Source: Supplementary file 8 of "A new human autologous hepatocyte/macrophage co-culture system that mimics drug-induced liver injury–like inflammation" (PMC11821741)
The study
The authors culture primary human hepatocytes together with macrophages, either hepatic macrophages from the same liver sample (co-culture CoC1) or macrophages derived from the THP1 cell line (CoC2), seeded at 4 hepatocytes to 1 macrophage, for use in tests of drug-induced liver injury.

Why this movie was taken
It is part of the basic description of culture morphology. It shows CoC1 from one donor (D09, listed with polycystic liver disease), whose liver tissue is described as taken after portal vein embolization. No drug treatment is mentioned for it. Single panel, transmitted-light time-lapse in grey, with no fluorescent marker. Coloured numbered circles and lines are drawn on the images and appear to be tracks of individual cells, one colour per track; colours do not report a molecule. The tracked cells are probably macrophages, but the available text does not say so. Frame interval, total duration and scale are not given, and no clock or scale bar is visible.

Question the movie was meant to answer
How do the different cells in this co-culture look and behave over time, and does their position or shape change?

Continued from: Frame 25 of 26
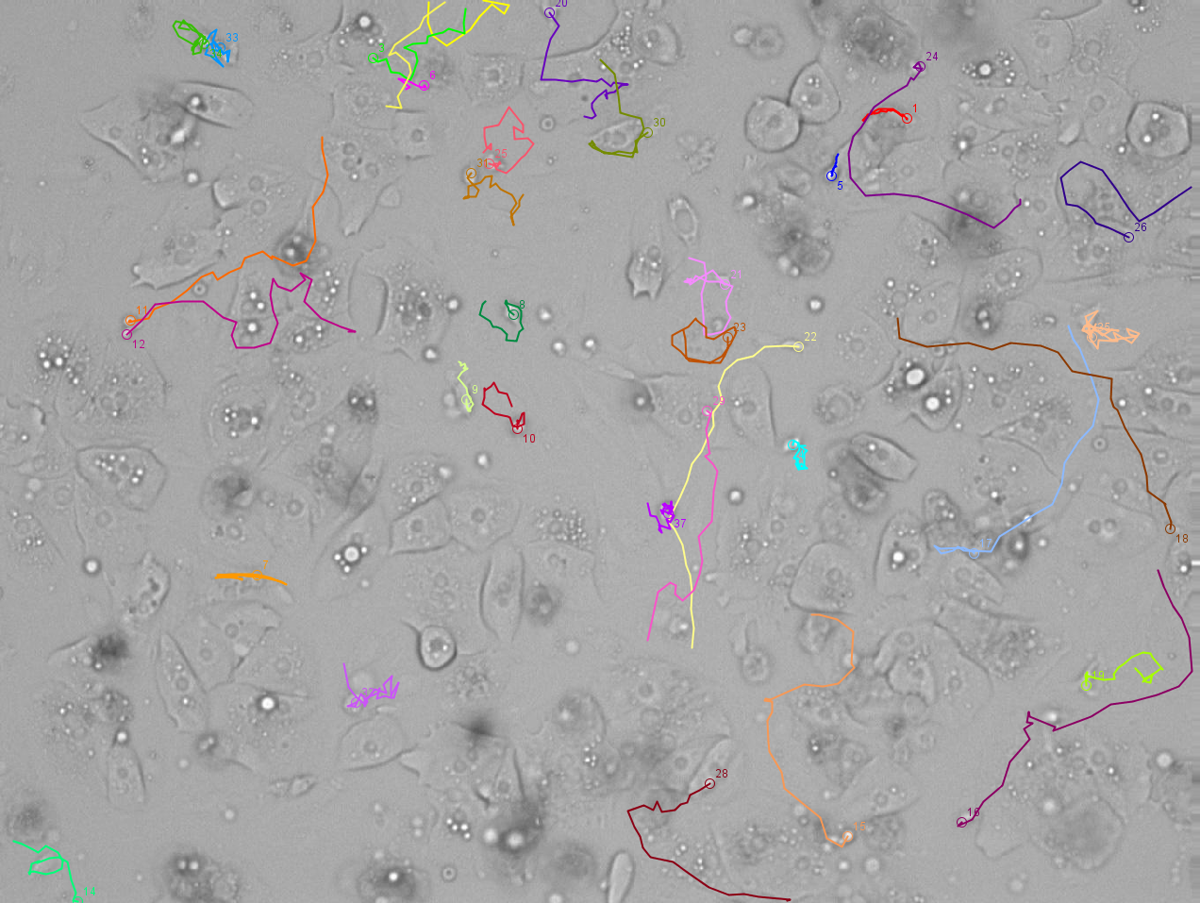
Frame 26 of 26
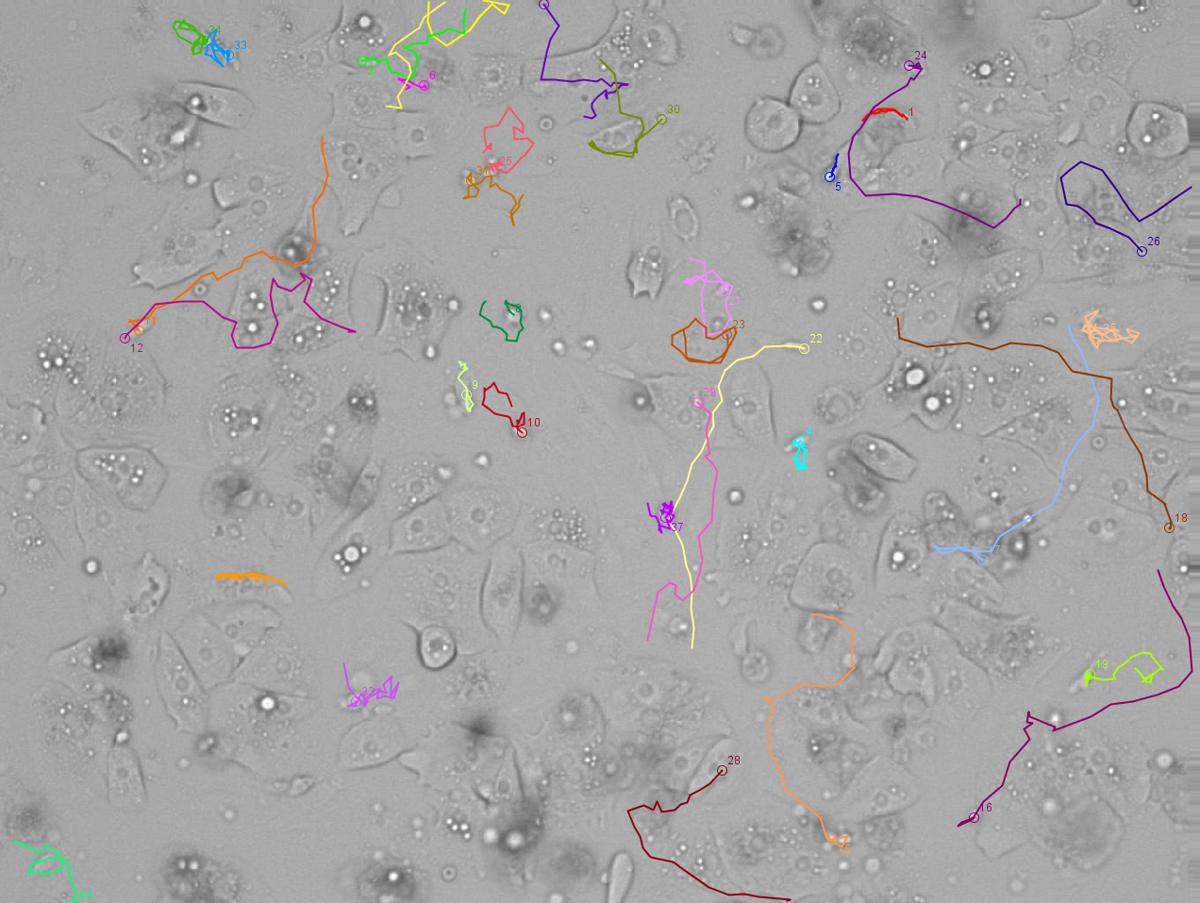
The macrophage-like cells end as they began, with some stepping and others pausing, so the culture has not settled into a fixed arrangement. Cell 16, stalled at the hepatocyte's corner, steps back along its path, which weakens the idea that it was drawn to that cell. Cell 22 slows and 18 almost stops, while 26 and 28 keep advancing, 17 continues away from the granular cell, and 30 moves out from the hepatocyte it had long followed. These unsynchronised changes probably reflect each cell's own actin polarity and local contacts more than a culture-wide signal.

Cell 29 steps off 22's route, giving no support to trail-following. Cells 11 and 12 remain neighbours, so the outcome of that contact is open. Cell 9 still has its pale bodies beside it.

The hepatocytes keep their places and large droplets, and all but the one retracted margin keep their shapes. Over the movie, position changed mainly in the small cells, mostly with short-lived contacts. No engulfment could be seen, but cell 9 carried rounded bodies along; whether it bound them, had taken them up, or formed them itself would need markers, as would macrophage identity and any cytokine exchange.

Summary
Human hepatocytes form anchored, loose islands here, while smaller cells, probably hepatic macrophages, crawl in the gaps and along or across the islands. No frame interval is given, so times are frame numbers. Hepatocytes, many filled with refractile droplets that are probably lipid, keep their places and large droplets to frame 26; one margin pulls back (frames 15–26). The small cells move from frame 2. By frame 5 some run persistently (22, 16, 17) while others search locally (4, 5, 33). These modes are partly interchangeable: 15 halts by frame 13 and restarts by 17; 16 runs, dithers, runs again by 21 and stalls by 25. Such switching probably reflects one actin front gaining or losing dominance. Meetings are mostly brief (22 with 37, frames 8–11; 24 past 5 and 1, frames 12–16), though 33 and 34 stay neighbours, and 11 and 12 meet at frames 7–8 and again at 24–26. Headings stay uncoordinated, against one shared attractant, but several cells follow the borders of other cells. Cell 9 carries pale rounded bodies with it (frames 9–19); no engulfment is seen.

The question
The movie answers the question partly. Position is clear: hepatocytes shift hardly at all (compare frames 1 and 26), whereas the small cells relocate to very different extents. Cells 22, 16 and 18 end about four hepatocyte widths from where they began, and 24 travels a similar path; 4, 5 and 37 stay local. Frames 5, 13, 21 and 26 show this best. Shape is answered less well. Hepatocytes remain flat apart from the retracting margin. Small cells do change outline: cell 9 stretches both ways by frame 7, then loses its upper extension, and an unmarked spindle cell shortens over frames 4–8. Fine protrusions are not resolved. Without markers, macrophage identity is unproven; other motile non-parenchymal cells exist in liver cultures (PMC13511627). Without interval or scale, speeds cannot be given. One donor and field cannot show whether this is typical.

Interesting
1. Several cells trace the edges of others. Cell 23 circles a granular body and retraces the loop (frames 1–26); 30 follows a hepatocyte's side, pauses at its tip and returns (frames 5–23); 1 and 7 shuttle along margins. Looping around hepatocytes is described for small motile cells in rat liver cultures (PMC13511627). The paths: fairly sure; guidance by edge adhesion or topography: moderate. A mark could also follow the moving lamella of one flat cell, as for 23. Test: membrane labelling, micropatterned edges, integrin blockade.

2. Rounded bodies meet different fates. Cells 11 and 17 pass dark bodies and leave them, but cell 9's pale bodies move with it by two to three of their own diameters while a nearby bright body stays still. Joint movement: sure; cause: open. They may be bound debris, already engulfed material or the cell's own vacuoles. Test: annexin V and pH-sensitive dye with confocal stacks, plus added apoptotic hepatocytes.

3. Motility varies widely between cells: some stay local throughout, others run repeatedly. This could be one population switching states, or a mix of resident Kupffer cells, recruited monocyte-derived macrophages and other non-parenchymal cells. Variation: sure; explanation: open. Test: longer tracking, then staining the same cells for CD68, MARCO and CCR2, across donors.

